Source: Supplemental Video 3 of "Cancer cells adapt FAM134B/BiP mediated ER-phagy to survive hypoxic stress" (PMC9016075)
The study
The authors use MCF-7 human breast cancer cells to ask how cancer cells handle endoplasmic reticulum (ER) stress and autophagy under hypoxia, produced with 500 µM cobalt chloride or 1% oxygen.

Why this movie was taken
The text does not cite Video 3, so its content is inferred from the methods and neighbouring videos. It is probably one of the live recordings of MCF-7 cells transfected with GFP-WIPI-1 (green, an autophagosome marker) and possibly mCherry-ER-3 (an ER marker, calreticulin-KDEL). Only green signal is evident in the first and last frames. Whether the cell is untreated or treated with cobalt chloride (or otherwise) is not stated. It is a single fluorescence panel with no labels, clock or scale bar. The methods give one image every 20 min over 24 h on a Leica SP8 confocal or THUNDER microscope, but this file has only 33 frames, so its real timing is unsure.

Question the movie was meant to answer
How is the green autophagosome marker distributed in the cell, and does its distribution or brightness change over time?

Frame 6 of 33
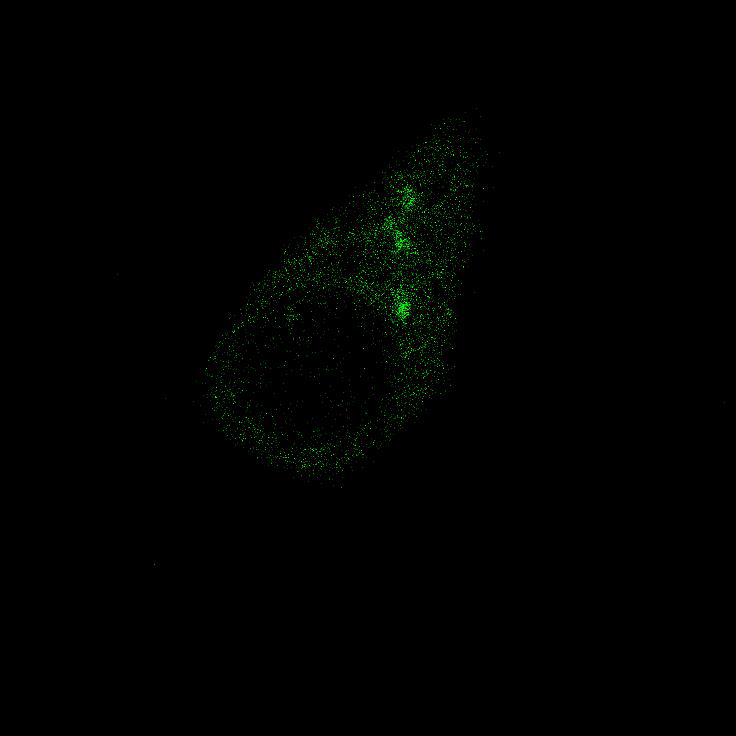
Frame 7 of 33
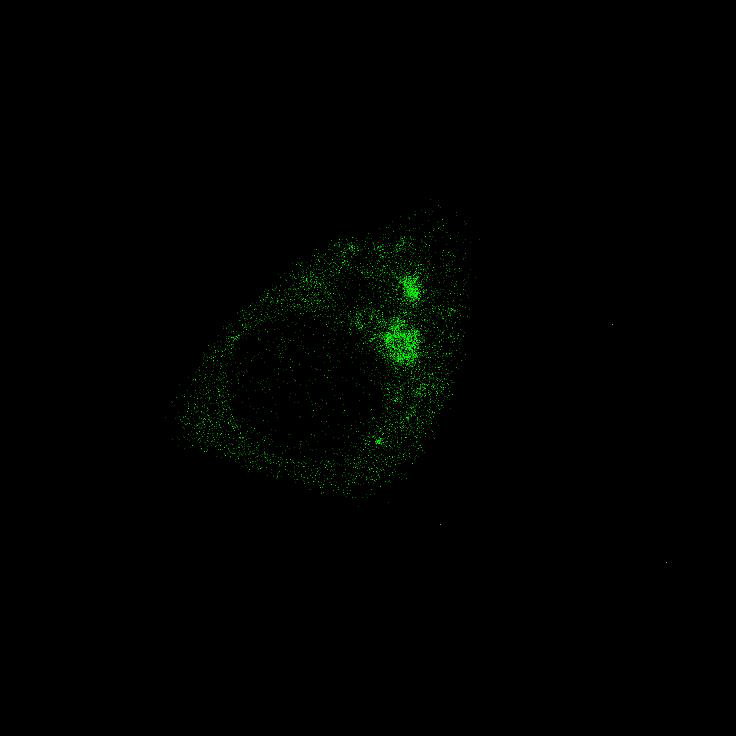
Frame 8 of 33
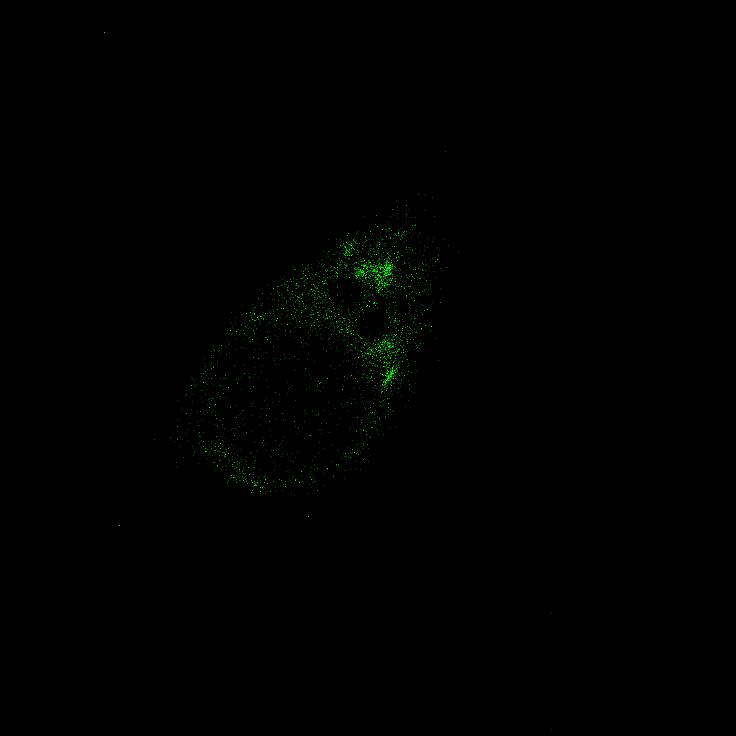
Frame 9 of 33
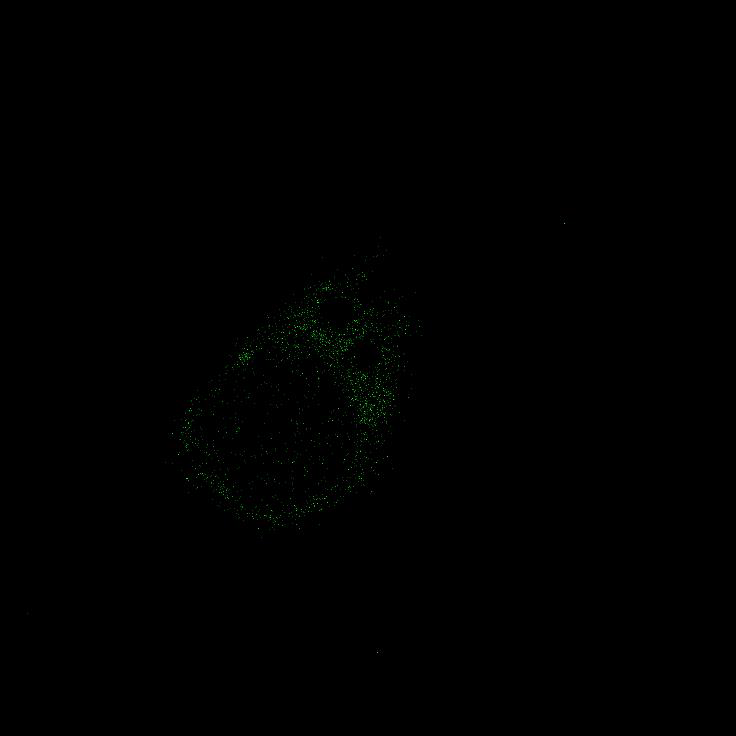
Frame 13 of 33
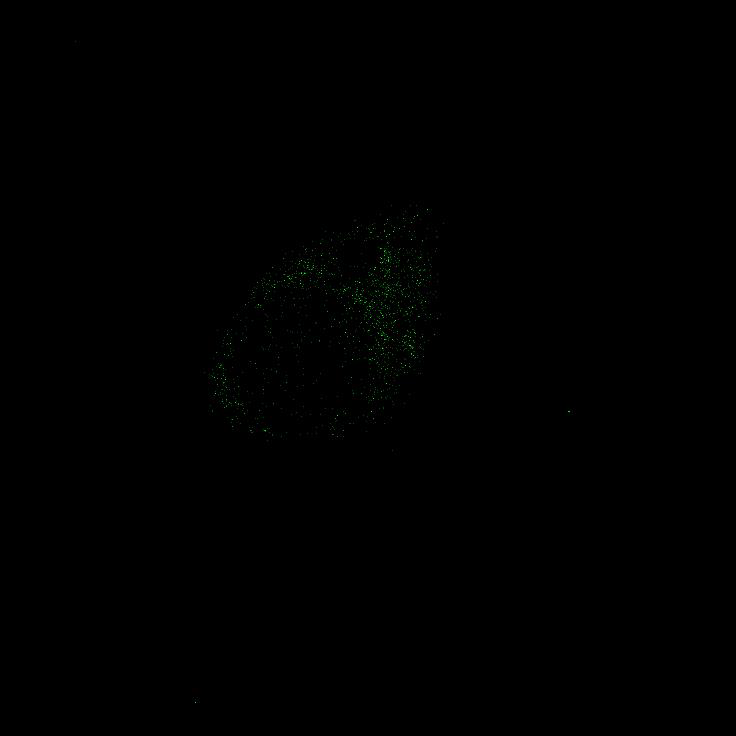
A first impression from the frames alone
WIPI-1 clusters are lost just as round WIPI-1-excluding compartments become clear beside them. Seen: one excluding compartment is hinted at in frame 7, when the clusters are brightest. By frame 8 two are clear, lying between the breaking clusters, and in frame 9 they persist while the broad clusters are gone. A new cluster then forms next to one of them at frame 10. Established: PI3P is converted to PI(3,5)P2 by PIKfyve or removed by phosphatases, WIPI-1 also acts on endosomes, and disturbed PI3P/PI(3,5)P2 turnover swells endolysosomes. Inference: the clusters could be endosomal or autophagic membrane that loses PI3P, or that feeds or neighbours a swelling vacuole, rather than phagophores that simply mature. The compartment rims are not labelled, so they hold little WIPI-1 once visible. The compartments may also just be easier to see once the bright clusters clear.

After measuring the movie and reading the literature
Dark round bodies, not tied to autophagy-cluster loss
In one filmed cancer cell (1 of 1), two round holes that exclude the green autophagy marker become clear as its bright marker clusters fade, but the holes are no nearer to the clusters than chance and, in another movie, similar holes are present while the clusters persist and then grow.

The finding needs four things: real holes, a cluster loss timed with them, closeness beyond chance, and a repeat. The first passes, the second is ambiguous, and the last two fail.

GFP-WIPI-1 marks membranes carrying PI3P and here forms broad perinuclear clusters. In this one cell, two round regions in frames 8-10 and one in frames 11-13 hold 0-14% of surrounding signal, against never below 60% in shuffled frames. They show no bright rim. They are real bodies that exclude WIPI-1.

The timing is close but unresolved. Cluster excess halves from frame 7 to 8, when the holes become sharp, but the frame-8 value equals frame 6; it first leaves its earlier range in frame 9 and partly returns in frame 10. Peak brightness relative to cytoplasm is unchanged in frame 8, so the order depends on the measure. Weaker dark patches exist from frame 3 (0.43-0.57). Planted full-size holes were mostly detected in frames 3-7, so visibility in this plane alone is a poor explanation, but a body moving into focus is not excluded: the footprint falls from about 82,000 to 45,000 pixels by frame 9, mean green twelvefold.

Closeness is at chance. In frames 8-10 between 23% and 62% of allowed cytoplasmic sites lie as near to a cluster as the holes do. With one cell this test is weak, but it gives no support.

Other movies speak against a link. The pairing appears in 0 of 3 testable WIPI-1 movies. Video 4 loses cluster signal without holes in 6 of 6 frames tested, where planted holes were always found. Video 5 has none in 3 of 3. Video 6 has a GFP-poor spot beside clusters from frame 1 while the clusters persist, and their area then rises from 1,477 to 3,463 pixels by frame 10. This is the opposite pairing, though the body may be of a different kind.

The paper does not cite Video 3, and no passage or figure opened (1, 2, 3, 5) shows this. The nearest paper opened shows that fission-defective WIPI1 enlarges LAMP1 compartments; swelling of late endosomes and lysosomes is known, and blocking PIKfyve raises WIPI-1 on autophagosomal membranes.

Inferred, about 65%: vacuoles or similar bodies share a crowded zone with clusters that fade independently. Identity, treatment and cause are untested. What remains new is a description of one cell.

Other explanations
1) Pure focal or z shift of a rounding cell, holes pre-existing out of plane, about 20%. For: footprint shrinks, graded patches from frame 3, holes gone by 14, clusters and holes changing together. Against: nuclear outline recognisable through frames 7-9. Needs z-stacks, which do not exist here.
2) Clusters lose PI3P and become or feed the swelling vacuole (the finding), about 5%. For: cluster signal and hole contrast change within frames 7-9; WIPI-1 binds PI3P and weakly PI(3,5)P2; fission-dead WIPI1 enlarges LAMP1 compartments. Against: chance-level adjacency, no rim, cluster re-forming at frame 10, clusters lost without holes in Video 4, a hole with clusters kept and growing in Video 6, and PIKfyve inhibition raising WIPI-1 on autophagosomal membranes. Needs PI3P, LAMP1 or lysosome labels, which do not exist here.
3) Lipid droplet or other solid inclusion, about 9%. For: round, smooth, rimless. Against: abrupt appearance, two becoming one. Needs a dye.
4) Noise or display clipping, about 1%: shuffled nulls exclude it (0.60 or above versus 0.00-0.14); clipping of low values may exaggerate depth.

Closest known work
PMC9108610 (opened at passages), nearest: WIPI1 works with retromer in endosomal fission; WIPI1 S69E gives grossly enlarged LAMP1 compartments. Same: WIPI-1 and enlarged endolysosomes. Different: mutants, HK2 cells, no time-ordered cluster loss. Left as new: only an unlabelled description in one cell.
PMC3543385 (opened at passages): GFP-WIPI-1 forms large elongated perinuclear and lasso-like structures; PIKfyve inhibition raises WIPI-1 on autophagosomal membranes. Accounts for clusters; argues against the link.
PMC10803372 (opened at passages): rapid, reversible PI3P-dependent swelling of late endosomes and lysosomes in cancer cells. Same: large vacuoles; different: drug-induced, not tied to WIPI-1 clusters.
PMC4493456 (opened at passages): WIPI1 found at LAMP1-positive vesicles.
PMC7587381 (not opened; search listing): cannabinoid-induced vacuolation in MCF-7.
PMC10309190 (not opened; search listing): PI(3,5)P2 reporter on macropinosomes and phagosomes.

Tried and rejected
Withdrawn: 'holes lead the cluster drop by one frame' (metric-dependent), and 'no repeat and no hole in Video 6' (a spot is there). First hole scan picked the nucleus; automatic segmentation crashed at frame 10 and was replaced by hand-placed nuclear circles. The 2.2x cluster areas of a check do not fall (4,961 in frame 7, 4,087, 4,748, then 7,193 in frame 10) because the threshold catches noise in dim frames; the fixed-level area does (3,335, 1,698, 0, 423). Video 6 planted controls were weak (residual 0.2 beat the native score in only 3, 6 and 2 of 10, because the native scores were already low), and its hole tracking is a frame-by-frame minimum in a fixed window, not a proven single body. Treatment, z-position and rim identity could not be tested.

